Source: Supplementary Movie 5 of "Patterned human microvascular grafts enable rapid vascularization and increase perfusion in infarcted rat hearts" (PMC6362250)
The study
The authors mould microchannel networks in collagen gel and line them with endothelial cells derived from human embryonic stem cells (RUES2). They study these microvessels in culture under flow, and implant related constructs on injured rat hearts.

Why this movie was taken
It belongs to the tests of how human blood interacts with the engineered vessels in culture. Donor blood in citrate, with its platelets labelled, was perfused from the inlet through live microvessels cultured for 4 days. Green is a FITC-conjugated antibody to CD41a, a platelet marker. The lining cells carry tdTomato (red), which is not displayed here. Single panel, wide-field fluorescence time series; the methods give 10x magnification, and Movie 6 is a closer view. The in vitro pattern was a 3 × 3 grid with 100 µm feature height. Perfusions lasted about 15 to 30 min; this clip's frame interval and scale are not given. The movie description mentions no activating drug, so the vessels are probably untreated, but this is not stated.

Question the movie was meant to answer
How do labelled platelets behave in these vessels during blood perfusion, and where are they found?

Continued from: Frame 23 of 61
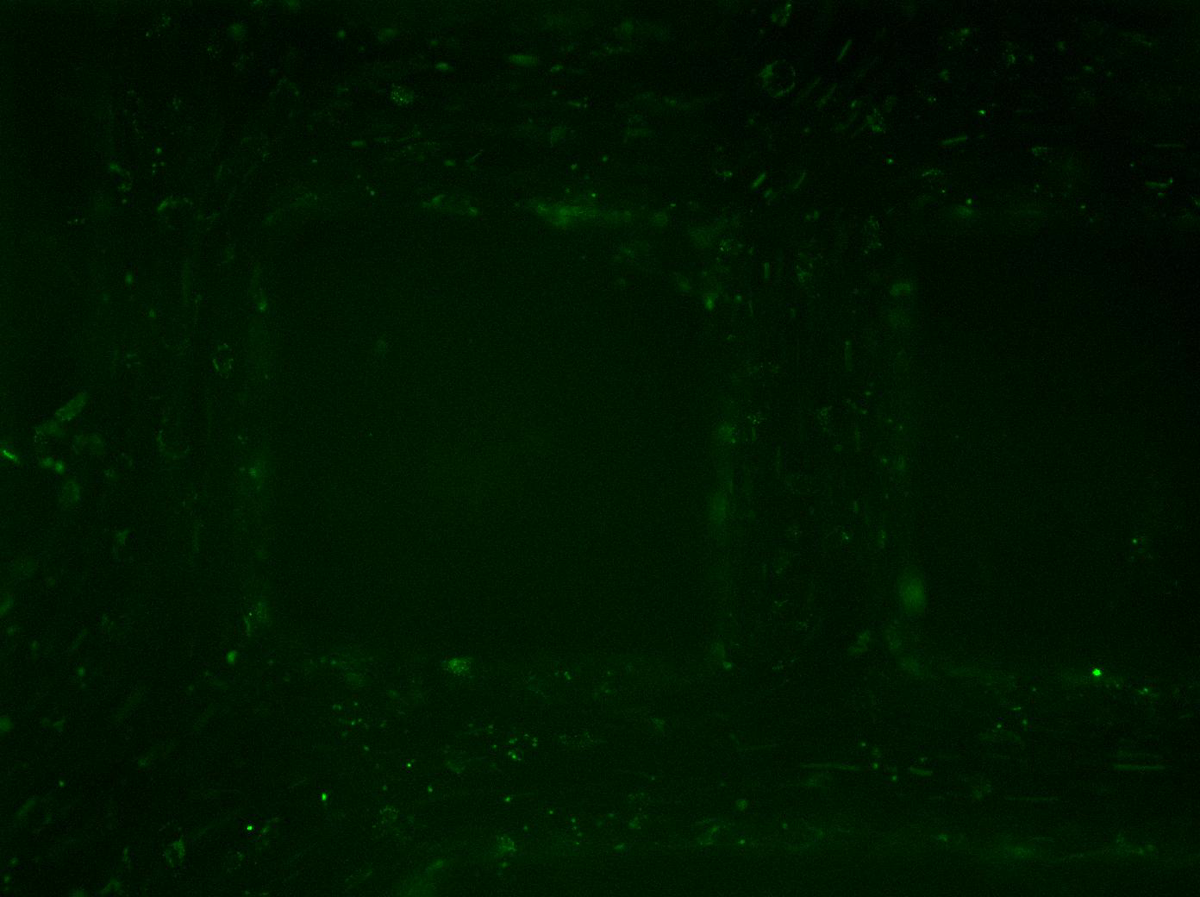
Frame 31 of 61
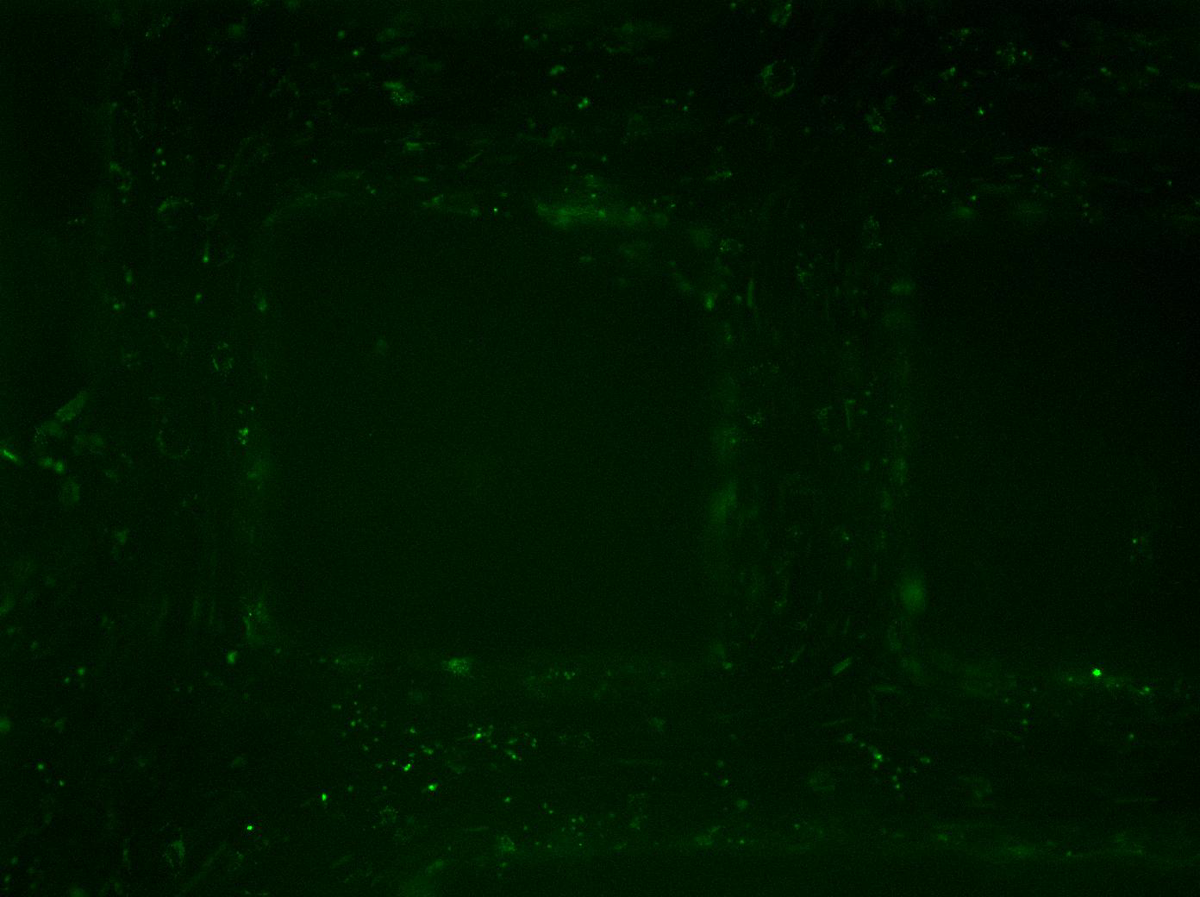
Platelets keep attaching at about the same rate as before, roughly five lasting points per frame across the view, but they collect in preferred places. Nearly all those bound at the start of the interval are still present, so adhesion far outpaces release. Beneath the central post, brighter points join the loose group on the channel floor one or two at a time and then hold their places, as firmly bound platelets would. A second group has become denser in the channel near the right-hand post's lower left corner. Along the central post's left wall, a bright dash, probably a small clump, advances upward in shortening steps and then stops as a compact pair or trio that stays. Slowing before arrest fits bonds taking hold, and blood near this wall evidently runs toward the upper channel.

Local patches of exposed collagen or von Willebrand factor could explain this uneven capture, as could ADP and thromboxane from platelets already bound. The floor points mostly sit side by side rather than merging, which favours an adhesive patch over a stacking thrombus, with citrate probably limiting aggregation. Streaks still pass through the branches and nothing visibly blocks a lumen. Much of the lining remains sparsely covered, so the network is not behaving as a uniformly adhesive surface.

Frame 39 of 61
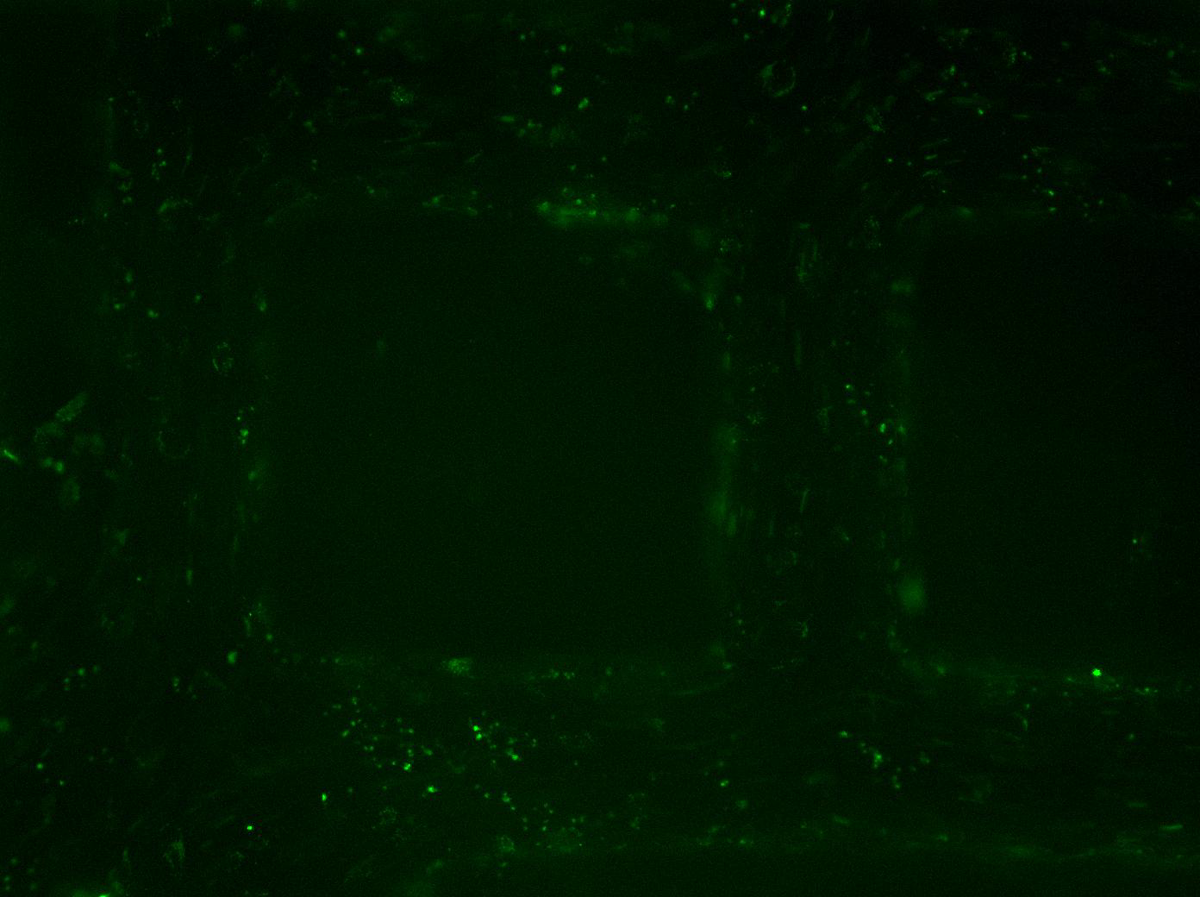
Platelet capture is spreading to new sites while the existing patches fill in, and arrest at the wall is visible as a process. In the branch between the posts, one bright platelet or small clump moves toward the upper junction, takes progressively shorter steps, then stops beside other points near the right-hand post's left wall. Slowing before arrest fits bonds taking hold: brief GPIb–von Willebrand factor tethers, perhaps followed by firmer integrin binding, though neither is labelled. Within a couple of frames, smaller points stop just upstream of it. That may be recruitment by the platelets already bound, or one locally adhesive spot catching several in turn.

Along the central post's upper edge, another point creeps unevenly to the granular patch, far slower than the streaking platelets. It looks more like rolling or slow sliding than free drift, and more points now sit around that patch.

Beneath the central post, the floor group gains points and extends along the channel. Most are still separate dots, but a few sites have become brighter and several times larger than a single dot, so small clumps may be starting there. A blurred band on the central post's right wall has also brightened since the start, probably platelets bound higher on the side wall, out of focus. Streaks persist in the branches, so blood still flows past this patchy adhesion.

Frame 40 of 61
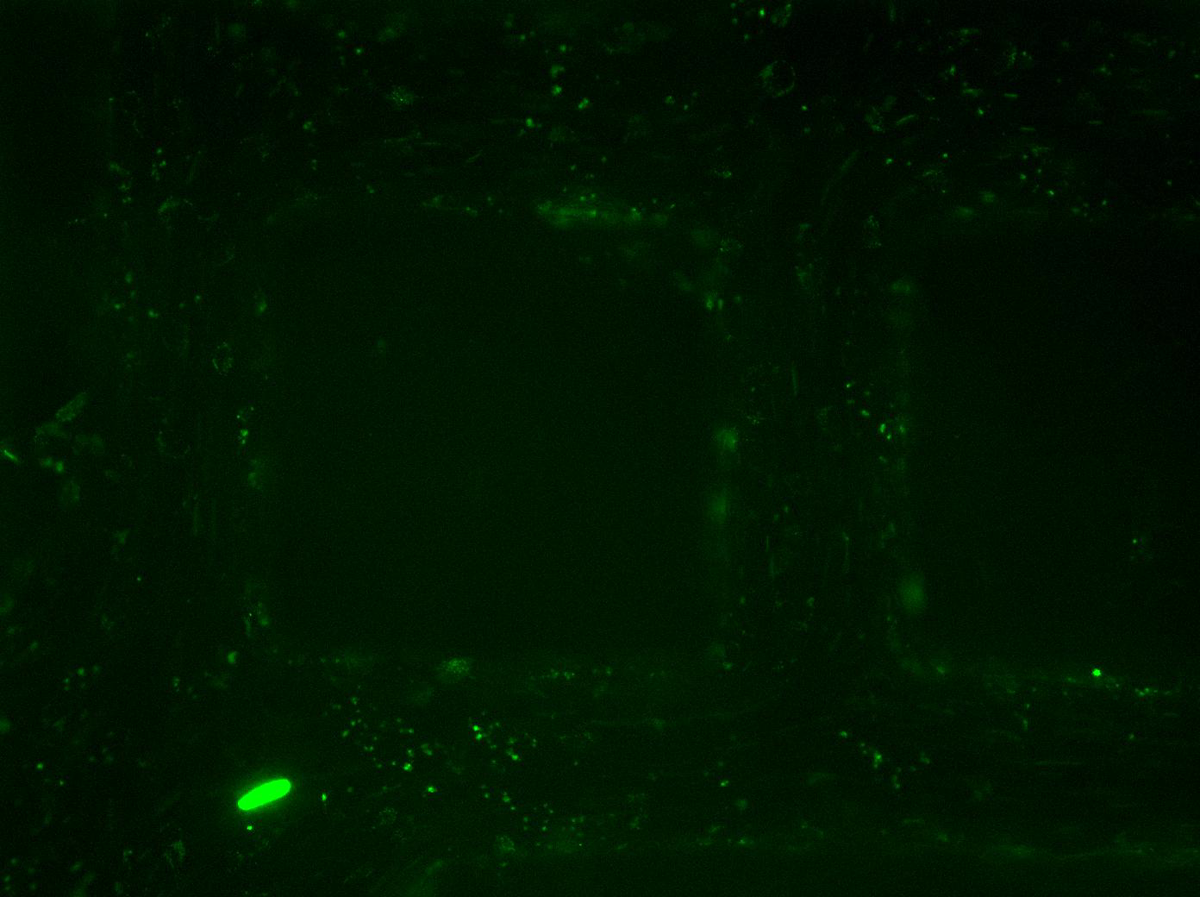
An unusually bright body has entered the junction at the central post's lower left corner, and blood flow most likely carried it in, since nothing was there one frame earlier. It could be a platelet clump shed from a surface upstream, or an antibody aggregate or piece of fluorescent debris. It far outshines any single platelet and saturates the detector, so its apparent size and platelet content cannot be judged. Its even width and rounded ends fit a compact body smeared by motion during one exposure, in line with the slanting flow there, although it could be truly elongated. Formation on the spot is unlikely, because no patch at that site had been growing. Whether it lodges or passes on needs later frames.

The bound platelets barely change. The floor groups beneath the central post and near the right-hand post keep their arrangement, and the platelets beside the right-hand post's left wall remain in place, including where the arrest was seen, which supports firm attachment.

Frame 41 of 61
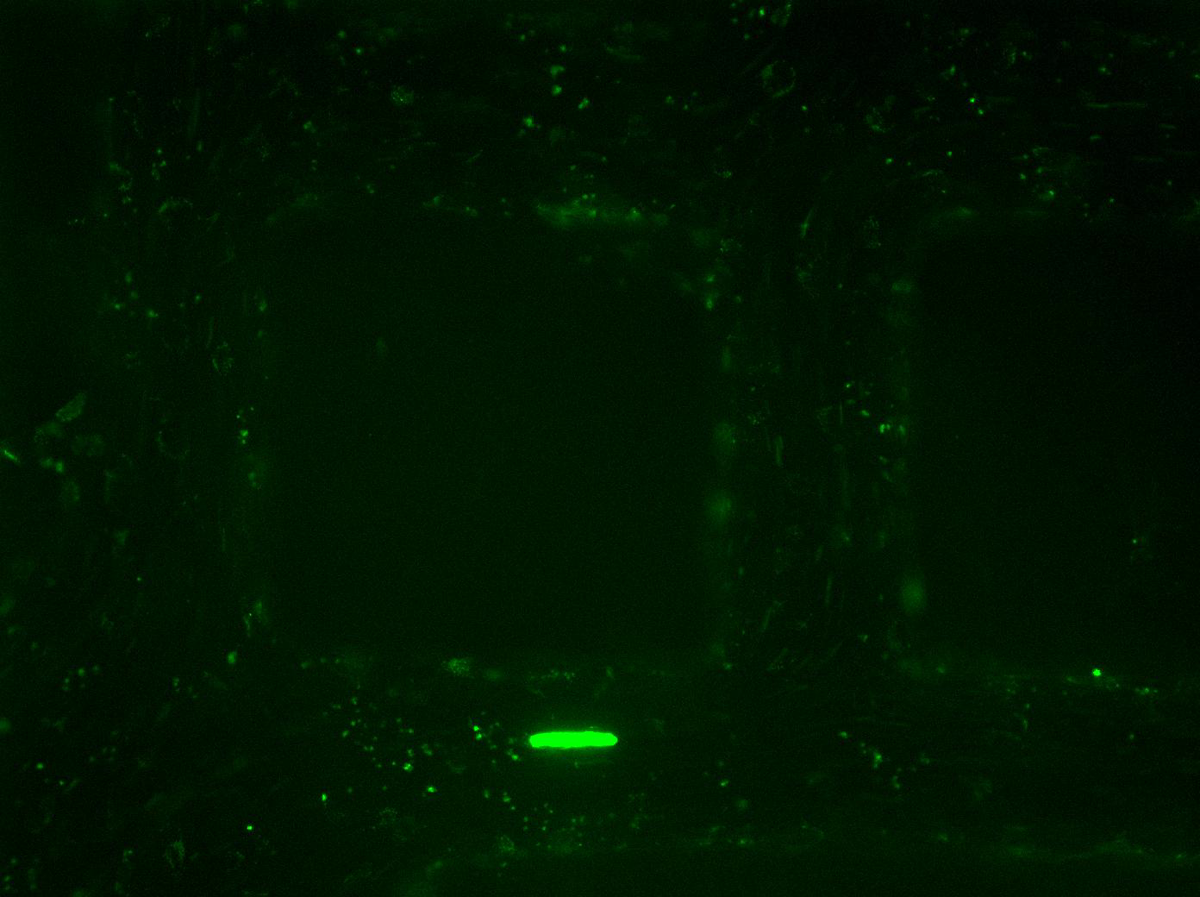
The flow has carried the bright body out of the junction and along the channel beneath the central post, so it did not lodge, and this lumen is open to something much brighter than a single platelet. If it is the same body, blood in this lower channel runs toward the right-hand post, which fits the earlier view that this channel feeds the branch between the posts.

Its image has turned from slanted to parallel with the channel, and is now longer and slightly narrower. This supports motion blur along the local streamline over a rigid rod. With the same exposure, a longer smear also suggests that the body sped up as it left the junction, perhaps by entering faster midstream. Its identity is still uncertain: a platelet clump, antibody aggregate or debris.

The platelets bound on the channel floor keep their arrangement as it passes above or beside them. None is visibly dislodged, and they have not captured it, so their attachment is holding under this flow.

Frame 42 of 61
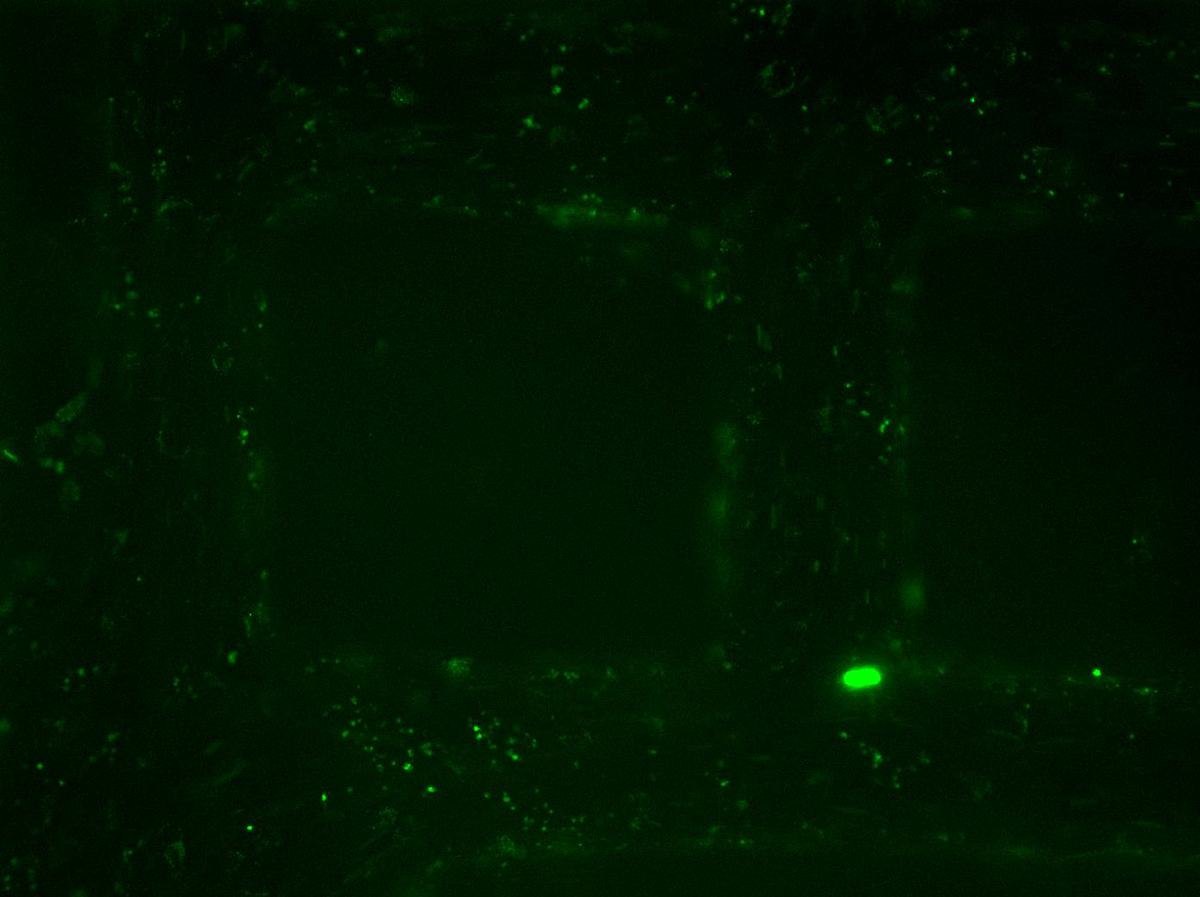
The bright body has been carried down the lower channel to the junction by the right-hand post's lower left corner, supporting flow in that direction. There the stream divides, some of it entering the branch between the posts and some probably continuing beneath the right-hand post. The body has shifted toward the post side and its image is less than half as long, slightly broader and tilted toward the branch. With a constant exposure, a shorter smear means it is moving more slowly, as expected near the corner where the dividing stream nearly stagnates. A body turned end-on could also look shorter, but the repeated match between smear and local flow favours motion blur. This frame cannot show which way it will go, or whether it has touched the wall.

The platelets bound on the floor beneath the central post and below this junction stay in place, so its passage has not visibly detached them. Short streaks in the branch show that blood still passes through it.

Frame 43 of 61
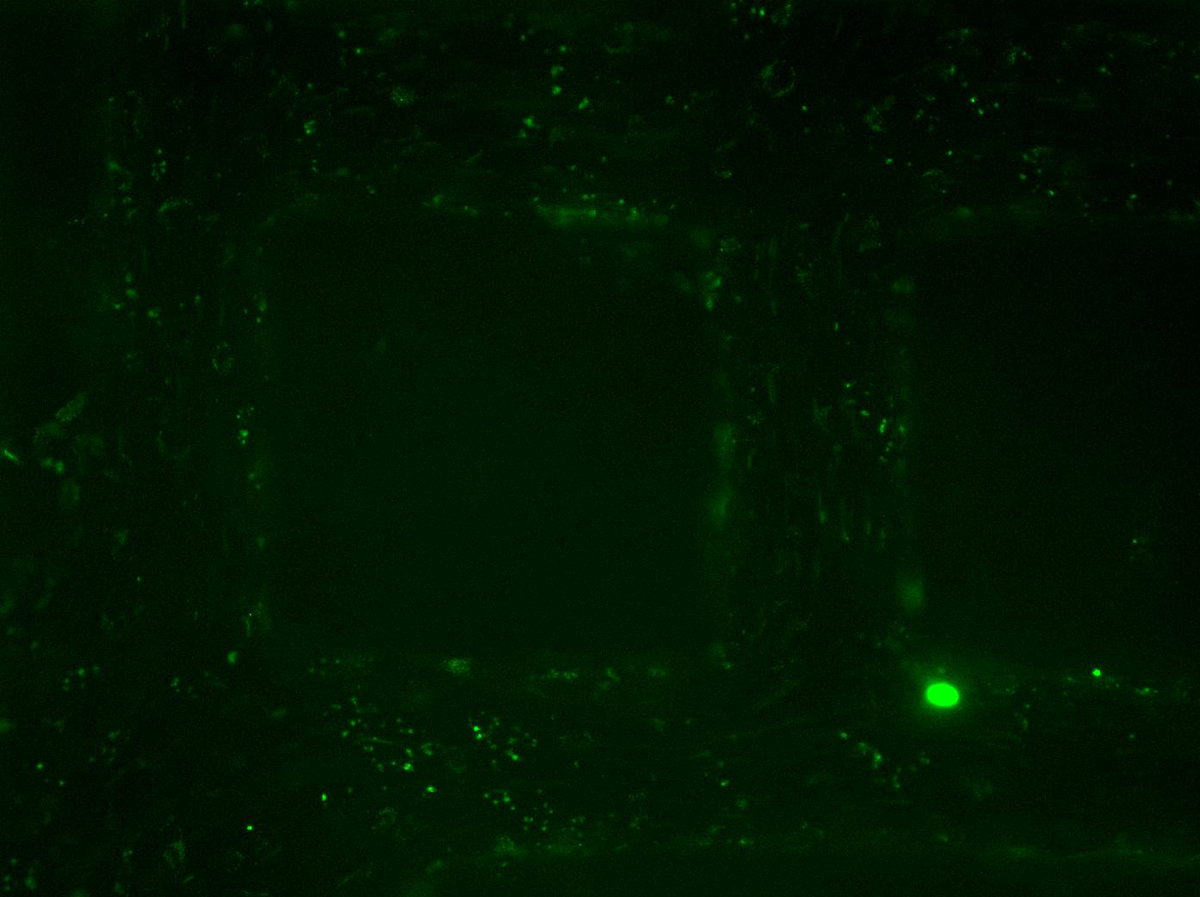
At the dividing junction, the bright body has gone with the stream that continues beneath the right-hand post. It has passed the post's lower left corner without lodging there, so some of the lower-channel flow does bypass the branch between the posts. Its path now bends slightly away from the post edge. It had been tilted toward the branch one frame earlier, so it probably travelled close to the dividing streamline, where a small offset decides the route. Its image is shorter and rounder again, which fits still slower motion near the corner, although defocus or rotation could add to the rounding. Brief wall contact cannot be excluded.

The branch is still fed: lengthwise dashes are clearer within it, and faint oblique streaks lead into its entrance from the lower channel. The platelets bound on the lower floor and beside the right-hand post's left wall keep their arrangement, with no visible detachment or new cluster where the body passed.

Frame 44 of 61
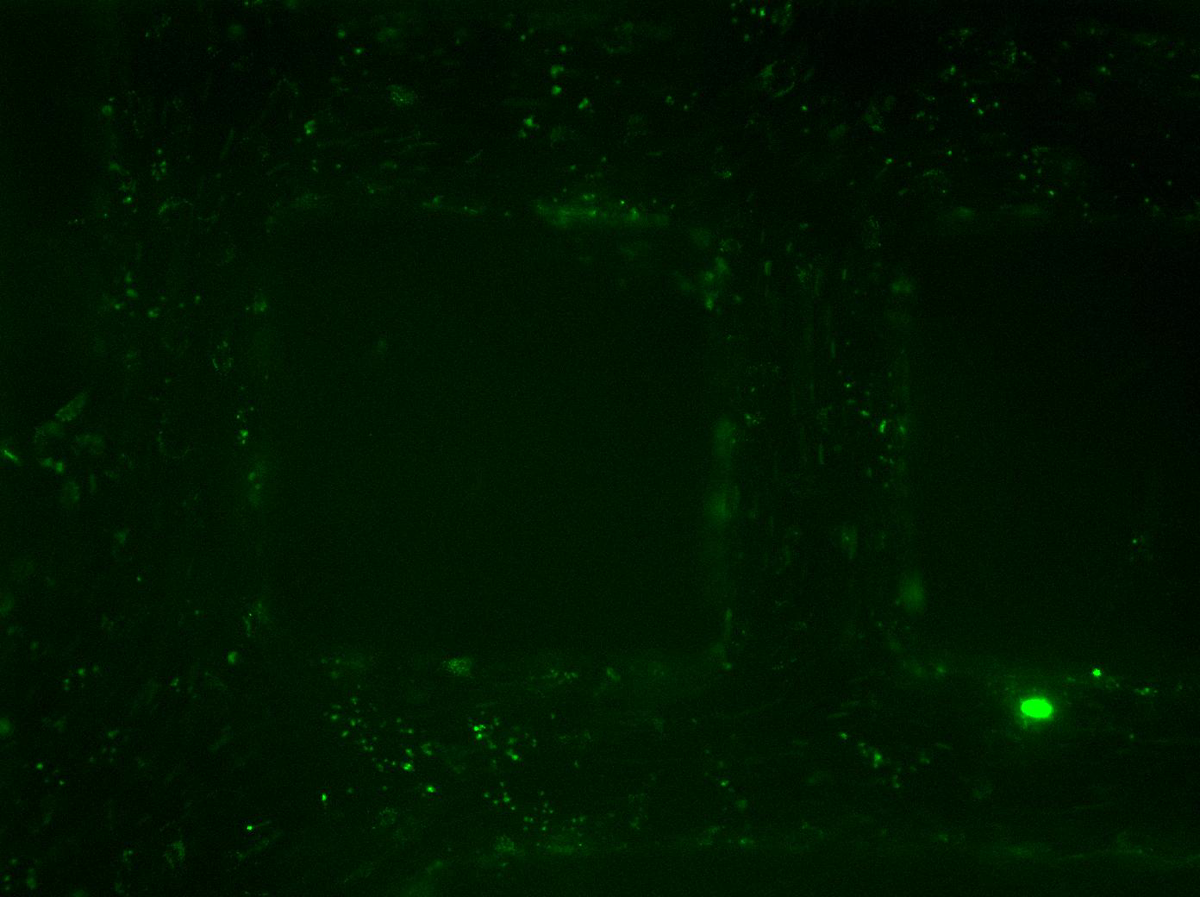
The stream beneath the right-hand post has carried the bright body further downstream, confirming the route it took at the junction. If it touched the wall near the corner, no bond held it there. It now travels within the lumen, a little below the post edge, and its image is slightly flatter and lies nearly along the channel. That fits a return to axial flow past the dividing point, though its length has hardly changed, so this frame gives no clear sign of renewed acceleration. A shift in focus could also explain the narrower outline.

The body has left no obvious deposit behind. A faint point at the post's corner is easier to see now, but it was already present within the body's glare one frame earlier. The platelets bound on the lower floor and beside the post's left wall keep their arrangement, while fine lengthwise streaks show the branch is still perfused. Adhesion therefore remains local, with both outlets of the junction open.

